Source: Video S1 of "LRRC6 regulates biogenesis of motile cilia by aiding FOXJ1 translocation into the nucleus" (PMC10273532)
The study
The authors made Lrrc6 knockout mice and examined what LRRC6, a cytoplasmic protein known as a dynein arm assembly factor, does in cells with motile cilia. They used electron microscopy, proteomics, RNA sequencing, immunofluorescence and airway basal cell organoids.

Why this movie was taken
It is the wild-type control for live imaging of cilia on brain ependymal cells; a companion movie shows an Lrrc6 knockout. The brain of a P14 wild-type mouse was cut with a vibratome into 100 µm coronal slices and the ventricle was filmed on a Zeiss Axio Observer A1. The methods give 100 frames per second; whether every camera frame is kept in this file is not stated, and no clock is printed. Single greyscale panel; no fluorescent marker or dye is mentioned for this imaging. Scale bar 20 µm. Neither the paper nor any label identifies individual structures in the frames.

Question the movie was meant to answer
What motion, if any, do the cilia of ependymal cells show in a wild-type brain ventricle, as a reference for the knockout?

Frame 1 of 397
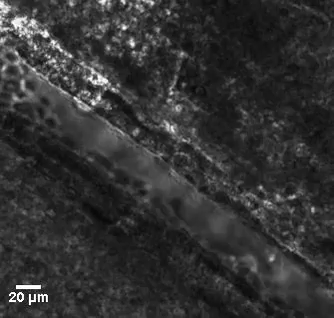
The multiciliated ependymal cells of this P14 ventricle line a narrow cleft, probably the pale, fairly uniform band about 25–30 µm wide running between two textured slabs of brain tissue. In life this lumen holds cerebrospinal fluid; in the slice it holds fluid open to the bath. By two weeks after birth, mouse ependymal cells normally carry tufts of motile 9+2 cilia. Dynein arms on the outer doublets use ATP to slide neighbouring microtubules, which bends each cilium, and coordinated tufts push fluid along the wall. Those arms are preassembled in the cytoplasm with factors such as LRRC6, so this wild-type tissue shows what intact motors can do, as a reference for the knockout.

The epithelium looks largely continuous after cutting: one wall keeps a sharp, thin apical border, where the cilia should project, while the opposite wall is darker and less well defined. Individual cilia are not resolved, since unstained contrast comes only from how the tissue refracts and scatters light. Rounded profiles roughly 10 µm across crowd one end of the cleft and could be loose cells or ependymal cells seen obliquely. A single frame cannot show beating; motion at the apical border or of material in the lumen would be the evidence.

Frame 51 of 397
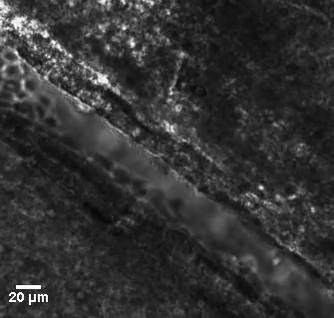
The ependymal cells along the sharply defined wall are probably beating their cilia. Fine bright lines and short streaks at their apical border rearrange from one moment to the next without drifting in one direction, while tissue far from the ventricle keeps its pattern. That fits dynein-driven bending cycles of cilia too thin to resolve here. The granular strip behind this border also shimmers but does not shift as a whole, so cilia lying above or below the focal plane are likelier than tugging of the wall.

The fluid is moving too. A body about 4 µm across in the lumen, toward the end away from the rounded profiles, swings roughly 5–7 µm along the cleft and back five times, every 9–11 frames, or about 10 times a second if every 100 Hz frame was kept. It is probably tethered or caught in a small eddy and pushed by cilia. Over tissue beyond the strip, a larger loose body, perhaps a cell or debris, covers nearly 40 µm between frames 22 and 26, about 1 mm/s at that rate. Beads beside the lateral ventricle wall in slices average 86 µm/s (PMC4714969), so ciliary tips may have struck it, or the true frame rate may be lower. The rounded profiles hold their places.

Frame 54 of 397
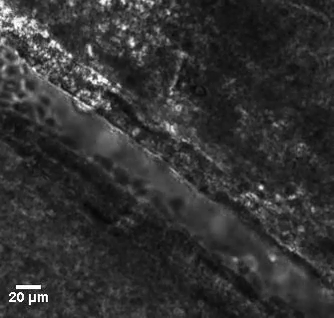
The ependymal cells are most likely driving ciliary beating fast enough to show between consecutive frames. Along their apical border, fine bright lines break up, brighten and re-form at every step, and two stretches sharpen into short streaks by the end. If all 100 Hz frames were kept, this spans only 30 ms. Mouse ependymal cilia have been reported to beat at about 11 Hz in room-temperature slices (PMC2791093) and from below 30 to above 60 Hz in warmed tissue (PMC5651853), so that is between a third of a cycle and nearly two.

The granular strip behind the border changes internally: a bright arch forms beside the border while nearby tissue and the rounded profiles stay put. This favours cilia moving across obliquely viewed wall over simple tugging of the wall, and argues against whole-slice vibration.

A loose body moves off the strip's far edge at the same time, travelling about 20 µm in three frames and looking like a rod about 9 µm long once it clears the strip. Its continuous path makes it a particle or cell carried by moving fluid, not a ciliary tuft. The luminal body swings about 3 µm back toward the rounded profiles, so fluid is being pushed, though not shown to travel one way.

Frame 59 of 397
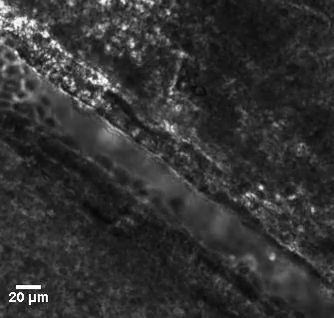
The ependymal cells keep beating, and the fluid now visibly carries loose bodies over the tissue behind them. The bright arch at the apical border bulges slightly into the lumen, fades and breaks up over the next two or three frames, stands out again one frame before the end, then flattens. A border streak farther along the same wall dims and re-sharpens. One such return cannot set a beat frequency.

The rod-like body beyond the strip turns at frame 55, comes back and lies over the strip again by 59, covering roughly 50 µm in five frames. A second body enters at the end of the strip nearest the rounded profiles and moves about 45 µm along it between 55 and 58. The two travel in different directions, which fits a local eddy stirred by the cilia rather than a single stream. At about 10–15 µm per frame they would move at 1 mm/s or more if every 100 Hz frame was kept, about the speed expected of a ciliary tip.

The hazy patch in the lumen darkens as a disc at 58 and brightens at 59, so an out-of-focus body may be passing there. The small luminal body barely moves over these frames.

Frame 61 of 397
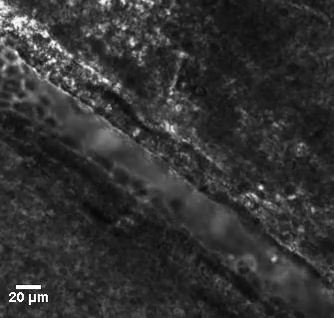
The ependymal cells appear to be carrying their cilia through part of another stroke, with a clearer view of how far they reach. Midway along the sharp wall, fine bright lines lie close to the apical border, fan out roughly 8 µm into the lumen one frame later, then draw back against the wall. That reach is about the length of an ependymal cilium, so a tuft swinging out and folding back fits better than movement of the cell surface. Power and recovery strokes cannot be told apart here.

Beside this tuft, the hazy luminal patch broadens and brightens as the lines retract, probably because an out-of-focus body or stirred fluid refracts the light differently. The granular strip darkens and its far bright edge thins where the looping body has just returned, so that change probably comes from the body passing over the strip rather than from the wall or its cilia. Tissue far from the wall holds still. The small luminal body shifts only about 2 µm, a small part of its usual swing.

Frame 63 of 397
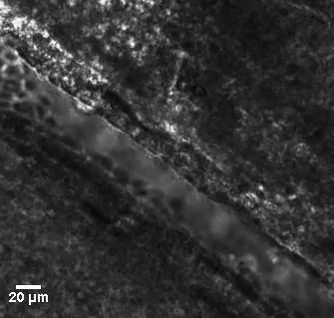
The ependymal cells are probably bringing their cilia into another phase of the beat cycle. A patch about 15 µm long on the apical border, apparently the site of the earlier arch, bulges faintly into the lumen, then brightens over the next two frames. It last stood out around frame 58, but this patch does not repeat at a fixed interval, so the gap gives no frequency.

Farther along the wall, fuzzy fine lines sharpen into thin streaks by the last frame, as if cilia now lie flatter against the cells. This comes slightly after the patch starts to brighten, so neighbouring tufts may be out of phase, though two frames cannot establish a travelling wave.

The hazy luminal patch dims as these lines flatten, so its brightness does not simply follow ciliary position; out-of-focus bodies drifting past could change it as well. The small luminal body fades nearly in place, probably by leaving focus as it nears one end of its swing.

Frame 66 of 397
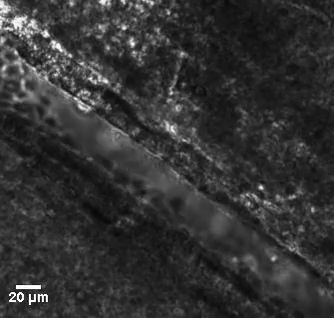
The ependymal cells are still swinging their cilia out from the wall, and one tuft may now show curvature. Beside the hazy luminal patch, thin lines lie close along the apical border, then splay into the lumen, and by the last frame a small hook reaches roughly 5–8 µm from the cells. A bent shape of about ciliary length suits axonemes curved by dynein-driven sliding, although overlapping cilia, a snagged strand or the refracted edge of a loose body passing out of focus could look similar. Farther along the wall, a short streak appears just off the border for two frames and then weakens, probably another tuft passing through focus on its own schedule.

The bright patch by the border stays bright throughout and only changes shape, so its brightness is a poor clock for the beat. Just behind it, the granular strip stays dark where a loose body still lies over it.

The small luminal body sharpens again in almost the same place, which supports its having left focus earlier; it appears held or trapped locally.

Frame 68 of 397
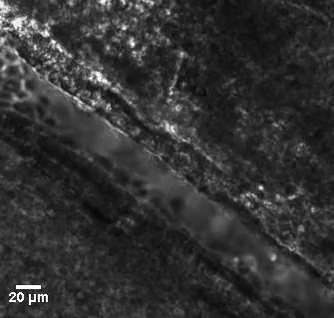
The ependymal cells may have folded the curved tuft back against their apical surface. The hook beside the hazy luminal patch is gone one frame later, leaving a sharp line on the border with a short stub projecting from it. By the last frame, thin streaks lie almost flat along the wall. If every 100 Hz frame was kept, that withdrawal of 5–8 µm took about 10 ms, a plausible speed for dynein-driven cilia. At frame 67, however, a dark disc appears in the haze within about 10 µm of the hook's place, so the hook may instead have been the edge of a loose body drifting past out of focus.

Nearer the rounded profiles, the bright border patch flattens, then dims and splits into fine streaks. A ring-like profile in the granular strip behind it fades with it, while tissue far from the wall holds still. A loose body over the strip casts a dark area close by, so its passage could explain part of this, together with cilia changing angle.

The hazy patch dims with the disc and partly recovers while the streaks stay flat, so it does not report their position. The small luminal body barely moves.

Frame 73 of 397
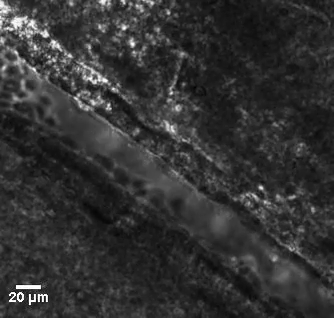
The ependymal cells keep their cilia cycling while the fluid they stir sweeps a loose body out over the tissue again. Midway along the sharp wall, the bright border line breaks into fainter, slightly splayed strands, then sharpens again by frame 72. Beside the haze, the wall looks more alike at 69 and 73 than most frame pairs do, which would suggest about 25 Hz if every 100 Hz frame was kept. The arch-shaped patch nearer the rounded profiles brightens at 69 and again at 73, but its fine pattern is no more alike than chance, so the rhythm is local at best and could be aliased. Such repetition fits dynein sliding that switches between opposite sides of each axoneme, which the movie cannot show directly.

The bright body over the deeper tissue can be followed through the dark rim around it: it leaves the strip's far edge by frame 70, turns about 20 µm farther out at 72 and is coming back at 73. This retraces the outward and return path seen around frames 53–59, so fluid above the slice probably recirculates in an eddy. The luminal body dims while shifting less than 2 µm.

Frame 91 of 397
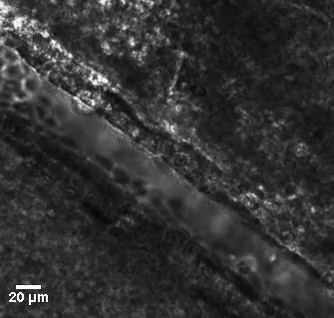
The ependymal cells keep their cilia beating over what would be about 180 ms, several strokes, if every 100 Hz frame was kept, while the eddy they probably drive makes another turn. Nearer the rounded profiles, the bright border patch alternates between a compact arch and a smooth, soft-edged bulge a few micrometres into the lumen, and by frame 91 it is bulging again. Its frames at 73 and 85 are only slightly more alike than average, which does not support a fixed period.

The granular strip's far edge flares outward at frames 76 and 88 but stays tighter at 82. Those flares are the loose body crossing the edge: it returns to the strip at about 76, rises off it again at about 87 and reaches its far turn near 91, some 19 frames after the previous one. They therefore report moving fluid rather than ciliated wall or tugging.

The rounded profiles hold their places. The luminal body swings almost 5 µm along the cleft and back, with far points at 76 and 88, so it too is driven rhythmically, on a shorter cycle than the loose body. Fluid is clearly moved, but no one-way flow is shown.

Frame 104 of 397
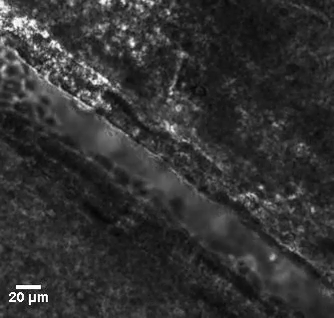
The ependymal cells keep cycling their cilia, but neighbouring stretches do not repeat together. Nearer the rounded profiles, the soft bulge on the apical border flattens and breaks into streaks by frames 95–97, is back at 100, and thins again by 104. Beside the haze, frames 91, 93 and 95 do resemble 100, 102 and 104 more than most pairs, with the haze dim, then intermediate, then bright. The border patch does not: its fine pattern at 93 and 95 differs from that at 102 and 104. The shared sequence is therefore confined to the haze, where out-of-focus bodies also pass, and gives neither a beat frequency nor evidence that the two stretches are coupled.

The loose body sinks back from its far turn onto the strip by about 94. A similar body then shows on the far side of the strip, farther from the rounded profiles, at 99–103 and moves back toward the strip, as one circulating in the same eddy would. The rounded profiles stay put. The luminal body swings about 3 µm along the cleft, so the fluid is stirred locally while one-way flow remains unshown.

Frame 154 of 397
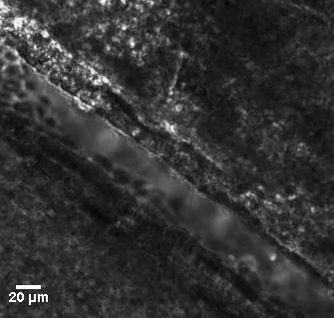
The ependymal cells keep beating for what would be another half second if every 100 Hz frame was kept, with no sign of slowing or stopping, so their dyneins probably still have ample ATP in the slice. Nearer the rounded profiles, the border patch swells softly into the lumen at frames 112, 129 and 137 but looks more broken at 121 and 154. Beside the haze, short strands splay off the wall at 121 and are drawn in by 129. The patch's fine pattern is lost within one or two frames and does not return at a fixed interval, as expected if many cilia at different phases overlap there.

A loose body now draws out the eddy in full. It rises from the strip's far edge at 105, turns over the tissue at 107, comes down on the side away from the rounded profiles by 110, crosses back over the strip at 116–120 and turns again at about 122. One circuit of roughly 100 µm takes about 15 frames, near 0.7 mm/s, and the far turn is passed again around 151. The luminal body swings up to 5 µm every 8–12 frames. Fluid is moved vigorously, but round a closed path.

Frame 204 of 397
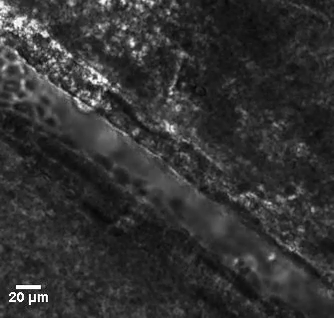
The ependymal cells keep beating their cilia for what would be another half second if every 100 Hz frame was kept, without visible fatigue. Nearer the rounded profiles, the border patch looks more broken at 154 and 187 but swells softly into the lumen at 196 and 204. Midway along the wall, thin lines that were slightly splayed at 154 lie sharp and flush with the cells at 204, so neighbouring tufts are probably at different phases.

The steadiest rhythms lie behind the wall. Throughout the recording so far, two patches about 20 µm behind the apical border, away from the rounded profiles, flicker at 24 and 33 cycles per 100 frames, and a third about 80 µm behind it at 29. At 100 Hz these would be 24–33 Hz, within the reported ependymal range, so out-of-focus cilia probably modulate the light there. Faster beats aliased by the camera remain possible.

A loose body reaches the far turn of the eddy at about 168, 184 and 198. The small luminal body swings up to 5 µm every 12–16 frames, and a fainter one near the opposite wall up to 6 µm on its own schedule. Both are probably tethered or trapped.

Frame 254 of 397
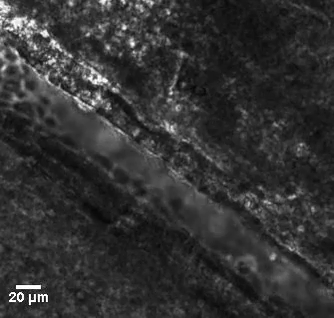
The ependymal cells keep their cilia moving at the same places along the wall for what would be another half second if every 100 Hz frame was kept. Nearer the rounded profiles, the border patch swells farthest into the lumen at frame 212, flattens at 221, swells again by 229, and lies flatter and more broken at 246 and 254. Midway along the wall, the lines that lay flush with the cells at 204 are looser and slightly splayed at 254. The two stretches have thus changed in opposite ways, which fits tufts out of phase, but these widely spaced samples give no frequency or wave direction.

Repeated return to a fixed border is expected if the cilia bend while their basal bodies stay anchored in the apical cytoskeleton, which is known from other work but not resolved here. The small luminal body swings about 5 µm along the cleft four times, every 11–13 frames, and ends almost where it began, as a tethered or trapped body driven by beating cilia would. The loose body is caught at the eddy's far turn at about 217 but then less regularly, so it may have left the loop or the plane of focus.

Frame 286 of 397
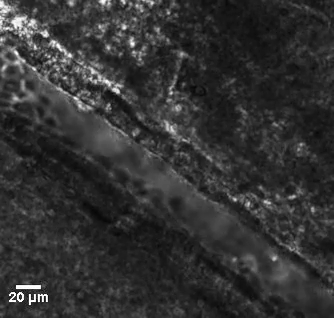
The ependymal cells continue to beat their cilia for what would be about 320 ms if every 100 Hz frame was kept. Nearer the rounded profiles, the border patch looks flat and streaky at frame 254, arched at 259 and flatter by 265, with a roughly similar outline sequence at 275, 281 and 286. Its fine pattern does not follow: 265 and 286 are clearly alike, 254 and 275 only slightly, and 259 and 281 not at all. The rhythm is therefore not a steady one, as expected if many cilia with different phases overlap in this patch. Midway along the wall, the splayed lines are again drawn in against the cells by 286.

The granular strip's far edge is broad and bright at 254, 270 and 275 and changes at 283–286, when a loose body comes over it from the tissue and darkens the strip. That change reports fluid motion, not a group of cilia in phase with the border patch.

The small luminal body swings up to 3.5 µm and its fainter neighbour about 6 µm, each returning, so the fluid is still being pushed to and fro without a shown net direction.

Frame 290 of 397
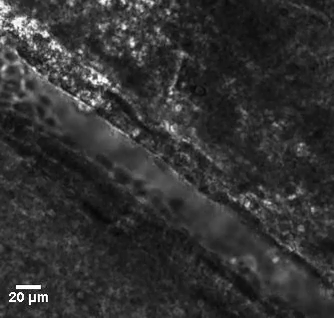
The ependymal cells carry one tuft quickly out and back here, while a neighbouring group of cilia probably swings on a different schedule. Beside the hazy luminal patch, fine lines lie along the apical border at frame 286, soften at 287, splay about 5–7 µm into the lumen at 288, then lie sharp against the wall at 289 and 290. That would be 10 ms to fold back if every 100 Hz frame was kept, a plausible speed for dynein-driven cilia of about this length. Nearer the rounded profiles, the border patch bulges most clearly at 289, just after those strands have retracted, so the two groups are probably out of phase.

The haze dims at 287, recovers at 288 and is brightest at 289, when it forms a rounded glow; an out-of-focus body may be passing there. The midwall lines look alike at 286 and 289 but the border patch does not, so this is no reliable whole-wall period.

The granular strip brightens toward its far edge at 289–290 because the loose body that shadowed it at 286 moves off across that edge onto the tissue, as in earlier circuits of the eddy. The small luminal body shifts only about 1.5 µm.

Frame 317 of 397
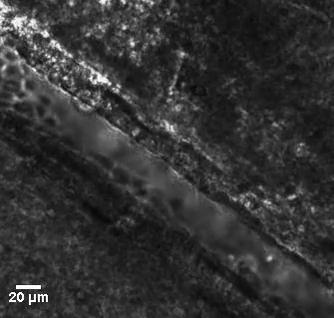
The ependymal cells keep beating over what would be about 270 ms if every 100 Hz frame was kept, and stirred fluid carries a loose body on a long circuit above them. The body moves from the tissue beyond the strip toward the end nearest the rounded profiles by 301, turns onto the granular strip at 303–308, then backs away and leaves past that end by 313, a path well over 100 µm. The bulge and the rearrangement right across the strip at 308 mark its passage, so they need neither another ciliary group nor tugging of the wall. Deeper tissue holds still. Nearer the middle of the wall, the border patch flattens at frame 299, swells softly at 303, is more compact by 313 and swells again at 317.

At 295 a bright body about 8 µm across, with a faint halo, stands beside the apical border within the hazy luminal patch, and it is gone by 296. Similar bodies appear over the strip at 292–293, but one body would have had to move 35–50 µm per frame, so they may be separate. Part of the haze is probably such bodies out of focus.

The small luminal body swings along the cleft, with far points at 300 and 313, and ends about 4 µm from where it began.

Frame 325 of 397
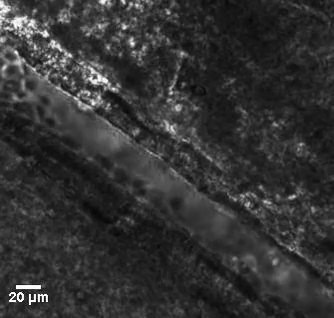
The ependymal cells keep their cilia beating while one stretch of the border holds an arched outline. Nearer the rounded profiles, the border patch looks arched or bulging through most frames from 317 to 324 and lies flatter, with a sharper line along the border, by 325. Its internal texture is new in nearly every frame. If every 100 Hz frame was kept, about 70 ms is too long for a single 25 Hz out-and-back stroke, so the outline probably belongs to the wall or to many overlapping cilia out of step, with the beating seen as the changing texture. A loose body also darkens the strip just behind the patch at 316–319 and alters its contrast.

As the patch flattens, the haze dims and fine streaks appear beside the border, probably neighbouring cilia coming into focus.

The small luminal body moves about 5 µm along the cleft, away from the rounded profiles, mostly after 322. This is one more outward half of the swing it has made since the start. Its fainter neighbour shifts about 3 µm the same way, but the two show no common timing over the recording so far, so a shared push is not needed and net flow along the cleft remains unshown.

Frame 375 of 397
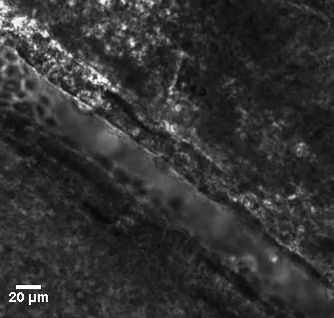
The ependymal cells keep beating for what would be another half second if every 100 Hz frame was kept, and several groups of cilia along the same wall still reach into the lumen at different moments. Nearer the rounded profiles, the border patch swells at frames 333 and 342, looks more broken at 350, is ring-like at 358 and 367, then softens by 375. Beside the haze, short bent strands stand off the wall at 358 but look flatter by 367. Those positions fit separate tufts at different phases, though such sparse samples give no frequency or wave direction.

A loose body about 10 µm across is carried onto the granular strip from the end nearest the rounded profiles at 330, moves some 40–50 µm along it, slows at 334–336, then goes back and leaves by 342. Its covering of the strip at 333 is therefore debris or a cell in the stirred fluid, not cilia briefly aligned. A second body crosses the tissue behind the strip at 346–355, covering about 60 µm overall, or 0.7 mm/s at 100 Hz. These are real displacements, in different directions.

The small luminal body keeps swinging up to about 5 µm, with far points at 325, 336, 348 and 364.

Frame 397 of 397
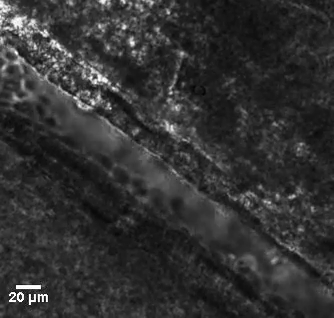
The ependymal cells are still beating their cilia as the recording ends, about 4 s after it began if every 100 Hz frame was kept. Nearer the rounded profiles, the border patch stands out as a soft bulge at frames 375, 382, 390 and 397 and looks flatter and streakier at 379, 386 and 393. Samples this far apart cannot give its rhythm, and the fine pattern of this patch has not repeated at a fixed interval earlier. Beside the haze, lines that stood slightly loose at 375 lie closer to the wall at 397, while fine streaks reach into the lumen farther along, so separate tufts probably remain out of phase.

The luminal body still swings about 4 µm along the cleft, with far points at 378 and 390, a period close to the one it kept through most of the recording. No loose body makes a clear circuit over the tissue in this last stretch.

As a wild-type reference, the movie supports sustained, local, repeated ciliary motion, consistent with working dynein arms, and fluid vigorous enough to carry loose bodies around local eddies. Wave direction and one-way flow along the ventricle are not established.

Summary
Multiciliated ependymal cells bend anchored cilia with ATP-driven dynein arms, which are preassembled in the cytoplasm with LRRC6's help; in life, coordinated tufts push cerebrospinal fluid. If every 100 Hz frame was kept, this P14 slice was filmed for about 4 s. Along the sharply defined wall, fine lines rearranged between successive frames from start to end, with no obvious slowing. Strands splayed roughly 5–8 µm into the lumen and folded back, as at 60–61 and 288–289. The border patch nearer the rounded profiles changed texture almost every frame without a fixed rhythm. A luminal body swung 2–4 µm (up to 6–7 µm early on) along the cleft and back about every 12 frames throughout. Loose bodies, probably cells or debris, were carried over the granular strip and the tissue behind it, repeatedly around a loop some 30–45 µm across (53–59, 70–76, 105–122) and along the strip and back (303–313, 330–342). Tissue far from the wall held still. Single cilia were not resolved, so attributing the motion to cilia is an inference from its place, reach and speed.

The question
Largely answered for presence of motion. The ependymal wall shows rapid, local, repeated motion throughout, most likely ciliary beating, and the fluid is stirred. By the same measure, frame-to-frame change relative to brightness at the knockout wall was about seven times smaller, with no beat-range peak and no looping bodies. That is one slice of each genotype, with different framing and focus. Some places kept a steady rhythm: patches behind the wall at 24, 29 and 33 cycles per 100 frames, and weaker ones at the border near 23 and 10. At 100 Hz these match reported ependymal rates, from about 11 Hz in room-temperature slices (PMC2791093) to above 30 Hz when warmed (PMC5651853), but aliasing and the uncertain frame rate remain. Power stroke, wave direction and one-way flow are not shown.

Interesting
1. Places along one ventricle flickered at different rates, and neighbouring tufts often seemed out of phase (204–254, 287–289). This could mean weak hydrodynamic coupling, or immature alignment at P14. Confidence is moderate for the differences and low for the cause. Faster imaging of identified tufts, at several ages and fluid viscosities, would test it.

2. Loose bodies circled in an eddy, one circuit taking about 15–19 frames, near 0.7 mm/s at 100 Hz. Beads near the lateral ventricle wall averaged 86 µm/s (PMC4714969), so ciliary tips may strike these bodies, or frames may be missing. Several strip-wide changes (61, 286–290, 308, 333) were these bodies passing. Confidence is high for the motion, low for its speed and for ciliary drive. Fluorescent beads with a timed camera, before and after blocking dynein, would test both.

3. The small luminal body's swing is slower than the flicker behind the wall. It may be tethered and pushed by several tufts, or trapped in a small vortex. Confidence is high for the rhythm, low for the mechanism. Imaging the nearest tuft and the body together would show whether they are locked.

